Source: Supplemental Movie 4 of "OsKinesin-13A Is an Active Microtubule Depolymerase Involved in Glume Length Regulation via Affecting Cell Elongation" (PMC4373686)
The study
The authors characterise sar1, a rice mutant with a single-nucleotide deletion in OsKINESIN-13A that causes a premature stop within the kinesin motor domain. They compare it with wild type (cultivar Zhonghua 11) to learn what this protein does in cells and organs. Kinesin-13 proteins in animals are known to regulate microtubule dynamics.

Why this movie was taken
It is one of four time-lapse movies of individual microtubules in living root cells (1 and 3 wild type, 2 and 4 sar1). This one is sar1. Green is EGFP-tagged rice α-tubulin, which labels microtubules. Root tips from one-month-old transgenic plants were kept in PME buffer at 23°C and imaged by spinning disk confocal; most cells analysed were at the late elongation or differentiation stage. Single panel. Added marks: blue arrowheads give the position of selected microtubules, red arrowheads track their plus ends. White clock is min:s, 00:00 to 03:17; 300 frames, about 0.66 s apart. Scale bar 5 µm.

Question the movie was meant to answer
How do the plus ends of individual microtubules behave over time in sar1 root cells, for comparison with wild type?

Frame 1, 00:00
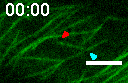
These are cortical microtubules in a living sar1 root cell, polymers of α/β-tubulin lying just beneath the plasma membrane, made visible by EGFP-α-tubulin built into their walls. In plant cells generally, this array guides cellulose synthase and so helps set the direction of cell expansion. It is remodelled mainly at the plus ends, which grow by adding GTP-tubulin, switch to rapid shrinkage (catastrophe) when the stabilising cap is lost, and sometimes recover (rescue). Animal kinesin-13s promote catastrophe by peeling protofilaments apart at microtubule ends, and Arabidopsis AtKIN13A also depolymerises microtubules [PMC4169273]. sar1 carries a truncated OsKinesin-13A, so the movie asks how plus ends behave when this protein is impaired.

At the start, the array is well populated and mostly aligned along one oblique axis, with a few microtubules crossing at an angle, so the mutant can still build and broadly orient polymer. Brighter, thicker strands are probably bundles, while faint, thin ones may be single microtubules. The selected microtubule is probably a thin one, the lower branch. It joins an oblique strand beside the authors' position mark, and its other end lies free just short of the main bundle's bend. The tip mark sits over a neighbouring strand (the upper branch), but its point is aimed at this free end, which would make that the plus end, facing the bundle. One frame cannot show whether it is growing, paused or shrinking, nor whether its behaviour differs from wild type.

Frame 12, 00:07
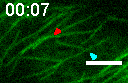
The tracked plus end is probably growing slowly toward the main bundle. The authors' tip mark stays put until about 00:06, then by 00:07 sits about 1.2 µm nearer the bundle, further from the position mark. That direction means the microtubule is lengthening, as expected if GTP-tubulin is added at a capped end.

The polymer itself shows much less change. The free end of the lower branch moves by only about 0.2 µm, close to what can be resolved, so the mark is placed in coarse steps and slightly ahead of the tip. The rate suggested by the polymer is a few micrometres per minute at most, not the 10 µm/min implied by the mark's step.

At the far edge of the array, the free end of the oblique strand also advances, by roughly 0.5 µm. The surrounding array keeps its layout. So far this sar1 cell shows slow growth and no clear shrinkage.

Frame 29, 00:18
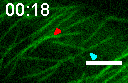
The upper branch, a thin microtubule running out from the bundle's bend, has gone into catastrophe, the first clear depolymerisation in this sar1 cell. It keeps its length until about 00:07, then loses roughly 2 µm from its free end by 00:18, at about 10-12 µm/min. Because the loss moves back from one end while nearby strands persist, protofilament peeling explains it better than bleaching or a change of focus. Impaired OsKinesin-13A has therefore not abolished shrinkage.

The tracked plus end of the lower branch is probably still growing. The authors' mark does not move, but the polymer's free end gains about 0.4-0.5 µm toward the bundle, around 2.5 µm/min. The oblique strand's far end advances by a similar amount. Neighbouring ends therefore switch independently, as expected if each gains or loses its own GTP-tubulin cap. Whether catastrophe is rarer than normal, or its rate altered, needs the wild-type comparison.

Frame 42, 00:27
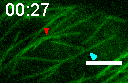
By the authors' tracking, the followed plus end grows closer to the main bundle: its mark holds until 00:21, then by 00:24 sits about 1.1 µm further toward the bend and stays there to 00:27. The polymer agrees in direction, but the gap between the lower branch's free end and the bundle narrows by only a few tenths of a micrometre. Slow tubulin addition, with marks placed slightly ahead, explains both better than a sudden jump.

The upper branch, which was shrinking, has stopped, its free end keeping nearly the same position throughout. That is a pause after incomplete depolymerisation, perhaps because the cap was partly restored, with no regrowth visible yet. The oblique strand's far end gains another 0.4-0.5 µm. Depolymerisation in this sar1 cell thus appears limited and local, while most visible ends grow slowly or hold.

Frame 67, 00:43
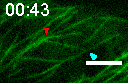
The tracked plus end reaches the main bundle. The gap between the lower branch's free end and the bend, clear at 00:00, has closed by about 00:40. The polymer has therefore lengthened by about 1.5 µm in roughly 40 s, a little over 2 µm/min, although the authors' mark has held since 00:24. Growth at this pace is slow, and from here neighbouring polymer makes the tip hard to see. In plant arrays generally, an end that meets another microtubule may zipper along it, cross over it or collapse; no collapse is visible here.

The upper branch holds its length, extending its pause. The oblique strand's far end gains about another 0.5 µm and so keeps growing at around 2 µm/min. Above, the outer microtubule of the arch extends toward the arm rising from the bundle. Several ends in this sar1 cell are thus elongating slowly, but plant microtubules also grow slowly or pause in wild type.

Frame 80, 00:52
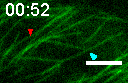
By the authors' tracking, the followed plus end has passed the main bundle and continues to grow away from the position mark. The tip mark is absent from about 00:46 to 00:51 and returns at 00:52 about 2.2 µm further on, beyond the bend. As one growth step this is too fast for a typical plant plus end, so the mark probably anticipates the tip or is placed loosely. At the pace seen before contact, the tip should still lie among the bundle's microtubules, where it cannot be resolved.

The lower branch now runs unbroken from the oblique strand into the bend, as expected if its microtubule crosses or joins the bundle without catastrophe. The arch has also become continuous: its outer microtubule has reached the arm rising from the bundle, so two opposed ends now probably overlap. The upper branch shows no net growth. This interval in sar1 is dominated by elongation, with no shrinkage that can be resolved.

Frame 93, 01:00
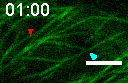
The authors' mark for the followed plus end does not move between 00:52 and 01:00, but the tip itself lies among bundled polymer, so slow growth or a true pause would look alike. The lower branch stays joined to the bundle, which rules out a withdrawal back along its own path.

The outer part of the upper branch dims by 01:00, yet the lower branch and the oblique strand dim in the same seconds. A shared change of focus explains this better than several microtubules losing tubulin together, so I do not count it as catastrophe. At the far edge, the oblique strand's end continues to advance at about 2 µm/min, and the joined arch persists. Slow growth thus continues in parts of this sar1 array, with no new depolymerisation established.

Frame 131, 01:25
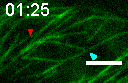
The followed plus end is probably still creeping through the bundle, although the authors' mark has not moved since 00:52. Where the lower branch meets the bundle, the polymer becomes brighter, and from about 01:10 this brighter overlap spreads along the growth direction. That fits added tubulin carrying one more microtubule across or along its neighbours, at the same 2-2.5 µm/min seen before contact. Bundle rearrangement could also contribute, so this is an inference.

The upper branch regrows slowly: its free end gains about 0.7 µm between 01:00 and 01:25, nearly 2 µm/min, so its earlier shrinkage has been rescued. In the arch, the overlap between the two opposed microtubules brightens. Slow growth, rather than quiet ends, is the main activity of this sar1 array, and no clear catastrophe occurs.

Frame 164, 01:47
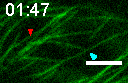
A catastrophe takes place in this sar1 cell, away from the tracked end. The arch's bundle-side arm is continuous at 01:29, then its outer end withdraws toward the bundle and most of the arm is gone by 01:47. It loses 3-4 µm in about 18 s, roughly 10-12 µm/min, a pace that suits protofilament peeling at a plus end. The progressive loss, while neighbouring strands stay visible, argues against flicker or focus.

The arch's outer microtubule survives, so two opposed microtubules had overlapped here. With its partner gone, its own end is exposed and keeps advancing toward the bundle by about 1 µm, near 3 µm/min. Growth and shrinkage thus run in opposite directions on the same track, as expected when each end depends on its own cap.

The authors' mark for the followed end does not move, but thin polymer emerges from the far side of the bundle near it by 01:40-01:47. It lies in line with the lower branch, so the tracked plus end has probably crossed and is still growing. Impaired OsKinesin-13A has not prevented extensive shrinkage.

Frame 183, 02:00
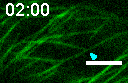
The followed plus end probably grows on beyond the bundle toward a neighbouring strand. The authors' tip mark holds until about 01:50 and is then absent, but the thin polymer that emerged in line with the lower branch lengthens outward: its front moves roughly 0.5 µm further from the bundle between 01:47 and 02:00, about 2.5 µm/min. Together with the approach to the bundle, this makes one slow, nearly continuous elongation more likely than the long pause suggested by the marks. This curved link is now nearly continuous between the bundle and its neighbour; a separate microtubule growing from the bundle remains possible.

The upper branch also reaches further, meeting the short oblique strand beyond it. The remaining outer part of the arch keeps extending toward the bundle. The lower branch persists, so the nearby catastrophe has not spread. This interval in sar1 is again mainly slow growth.

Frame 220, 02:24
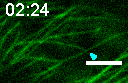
The curved link is completed by growth away from the bundle. Its front reaches the neighbouring strand between about 02:05 and 02:18, at roughly 2.5 µm/min, and the link then brightens along its length. In line with the lower branch behind it, this is probably the tracked plus end arriving beside another microtubule, though no tip mark confirms it. In plant arrays generally, MAP65 crosslinkers can hold such neighbours together.

The arch's outer microtubule keeps growing in from its far side and by 02:24 its end has merged with the bundle-side strand. The gap left by the catastrophe is thus bridged by the opposed microtubule on a slightly different path; the lost arm itself does not regrow.

Beyond the end of the upper branch, the short oblique strand loses about 1.5-2 µm between 02:04 and 02:24, leaving a bright stub. At roughly 5 µm/min, this is slow shortening with hesitations. A faint arm beside the curved link becomes a little brighter, but it was already present, so it is no new end. Growth and shrinkage coexist in this sar1 array.

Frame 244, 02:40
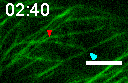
The authors' tip mark returns at 02:40 at the bundle's bend, about 2.6 µm closer to the position mark than when last shown. By their tracking, the followed plus end has stopped growing and begun to shrink back. The polymer does not yet show this: the lower branch still joins the bundle, and the curved link beyond it remains connected. Loss could have begun among overlapping neighbours, where it would be hidden, and because the mark was absent for nearly 50 s the switch cannot be timed.

The bright stub of the short oblique strand fades by about 02:29, probably completing its depolymerisation. The thin polymer now extending past its position belongs to the upper branch, whose free end reaches about 0.3 µm further by 02:40 and so keeps growing slowly. The faint arm beside the curved link dims at 02:37-02:40, but it has always been weak and nearby polymer flickers too, so this cannot be called catastrophe.

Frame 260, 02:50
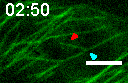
The followed plus end has undergone catastrophe: the tracked lower branch is depolymerising from its bundle end back toward the oblique strand. It still meets the bundle at 02:42, a gap opens from about 02:43, and by 02:50 the end has drawn back nearly 2 µm from the bend, at roughly 10-15 µm/min. The authors' mark moves the same way, about 3 µm in all since 02:40. The mark again overlies the upper branch, but its point follows the retreating lower end. Such a steady retreat at many times the growth rate is expected once the GTP-tubulin cap is lost and protofilaments peel.

The curved link on the far side of the bundle does not shrink with it. The loss therefore starts at the crossing, while polymer that probably belonged to the same microtubule survives beyond. Katanin severing at the crossover could produce this: in Arabidopsis, severed lagging halves largely depolymerise from the exposed plus end [PMC10095862]. Alternatively, the link is a separate microtubule and the tracked end never went that far. The upper branch meanwhile extends slowly at its outer end.

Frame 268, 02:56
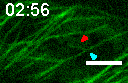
The followed plus end keeps shrinking. The lower branch's free end draws back another 1.3 µm or so toward the oblique strand by 02:56, about 13 µm/min, and the authors' mark steps 1.4 µm in the same direction. The tip is isolated here, so polymer and tracking now agree well: this is sustained depolymerisation of the selected microtubule in sar1. The speed fits a plus end rather than a minus end; in Arabidopsis cotyledon cells, plus ends shrink at about 19 µm/min but minus ends at only about 1.4 µm/min [PMC5443160].

The upper branch looks more continuous, but the oblique strand and the cytoplasmic background brighten with it from about 02:54. A change of focus explains that better than new polymer filling in. Its outer end may still be advancing slowly, by about 0.2-0.3 µm. The curved link beyond the bundle persists. Impaired OsKinesin-13A therefore leaves fast, extensive shrinkage possible, although it could still alter how often shrinkage begins.

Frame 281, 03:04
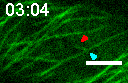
The followed plus end shrinks a little further, then nearly stalls. The lower branch's free end withdraws by almost another 1 µm until about 03:00, leaving a stub of roughly 1.5 µm attached to the oblique strand, and holds there to 03:04. The authors' mark, unchanged since 02:56, is aimed at this stub, so by their tracking too the end has slowed. A partly restored cap, or a stable patch of lattice near the junction, could stop the peeling before the microtubule is lost, but no regrowth is visible.

The upper branch looks brighter and more even, yet much of the array and its background brighten too, so this is probably focus rather than added polymer. Its outer end shows no clear further advance. The curved link stays joined to the neighbouring strand. After the rapid retreat, these few seconds in sar1 are quiet, but only wild type can show whether such pauses are unusually long.

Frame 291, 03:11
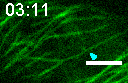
The followed microtubule is probably losing its last stretch of polymer. The stub of the lower branch holds its length until about 03:07 and is still faintly traceable at 03:09, then fades so that little remains beside the oblique strand at 03:11. Shrinkage has probably resumed after the brief stall, which means the end paused without a lasting rescue, although so dim a stub could also be lost in the raised background. The authors' mark keeps its position through 03:10 and is absent at 03:11, as expected if there is no longer an end to follow.

The upper branch does not shorten, and the oblique strand that the lower branch joined persists. The curved link beyond the bundle also remains. Depolymerisation is therefore confined to the tracked microtubule, as expected if each sar1 microtubule gains and loses tubulin independently.

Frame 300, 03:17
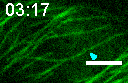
The tracked microtubule is essentially gone: the lower branch does not reappear beside the oblique strand, so its depolymerisation has probably run to completion without rescue, and the authors' tip mark does not return. The other ends are quiet in these last seconds. The upper branch still runs from the bundle's bend to about the same outer reach at 03:17, with no net growth or catastrophe that can be resolved. The curved link beyond the bundle flickers but is still traceable.

Across the movie, the followed plus end lengthens slowly, passes the main bundle, and then shrinks back rapidly almost to the position mark. A complete cycle of growth, catastrophe and depolymerisation is therefore still possible in sar1. Impaired OsKinesin-13A could make growth slower or catastrophe rarer, but only many tracked ends compared with wild type can test that.

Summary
Cortical microtubules in this sar1 root cell remodel end by end: an end grows while its GTP-tubulin cap survives, shrinks after catastrophe, and may pause or be rescued. The selected microtubule is the lower branch, which starts beside the position mark on the oblique strand. Its plus end grows slowly to the main bundle by about 00:40. Polymer in line with it spreads through the overlap, emerges beyond the bundle by 01:40-01:47 and reaches a neighbouring strand by about 02:18, forming the curved link. From 02:40 to 03:00 the lower branch depolymerises rapidly back from the bundle; its short stub stalls, then fades by about 03:11.

Elsewhere, the upper branch shrinks by about 2 µm (00:07-00:18), pauses, and regrows slowly from about 01:00. One arm of the arch is lost between 01:29 and 01:49 while the opposed microtubule keeps growing and bridges the gap by 02:24. Neighbouring strands persist, so the overall oblique orientation survives.

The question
The movie answers for one microtubule. In sar1, its plus end lengthens slowly and then undergoes a fast, nearly complete shrinkage. Visible polymer grows about 1.5 µm in the first 40 s, a little over 2 µm/min; if the curved link is the same microtubule, it gains about 5.4 µm by 02:18 at the same pace. The authors' marks move in coarser steps, about 4.5 µm by 00:52, then hold to 01:49, so that hold need not be a true pause. Shrinkage is about 13 µm/min from the polymer and 16 µm/min from the marks. Catastrophe therefore still occurs with impaired OsKinesin-13A. In the wild-type companion movies, marks advance at about 5 µm/min and, in the one that shrinks, retreat at nearly 20 µm/min; in the other sar1 movie they advance at about 3 µm/min. Slower growth in sar1 is thus possible, but four microtubules, one per movie, cannot establish it or compare catastrophe frequency and pausing.

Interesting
1. *Loss that starts at a crossing.* The lower branch depolymerises from the bundle backward while the curved link beyond survives. If both were one microtubule, severing at the crossover, perhaps by katanin, exposed an unstable plus end; otherwise the link is a second microtubule. Sure of the one-sided loss, unsure of the cause. Test with labelled katanin and EB1, in sar1 and wild type.

2. *Opposite fates on one track.* In the arch, one end shrinks at 10-12 µm/min while the opposed end grows toward it at about 3 µm/min, in the same cytoplasm. Conditions across the cell therefore do not decide the switch; each end's own cap or proteins probably do. Confident in the movement. Test with EB1 comets, which should mark only the growing end.

3. *Uniformly slow growth.* The lower branch, upper branch, arch and the oblique strand's far end all extend at about 2-3 µm/min, below the 7.4 µm/min of plus ends in Arabidopsis cotyledons [PMC5443160]. The mutation, root age, buffer or species could explain this. Moderately sure of the rates. Test by measuring many ends in sar1 and wild type under the same conditions.

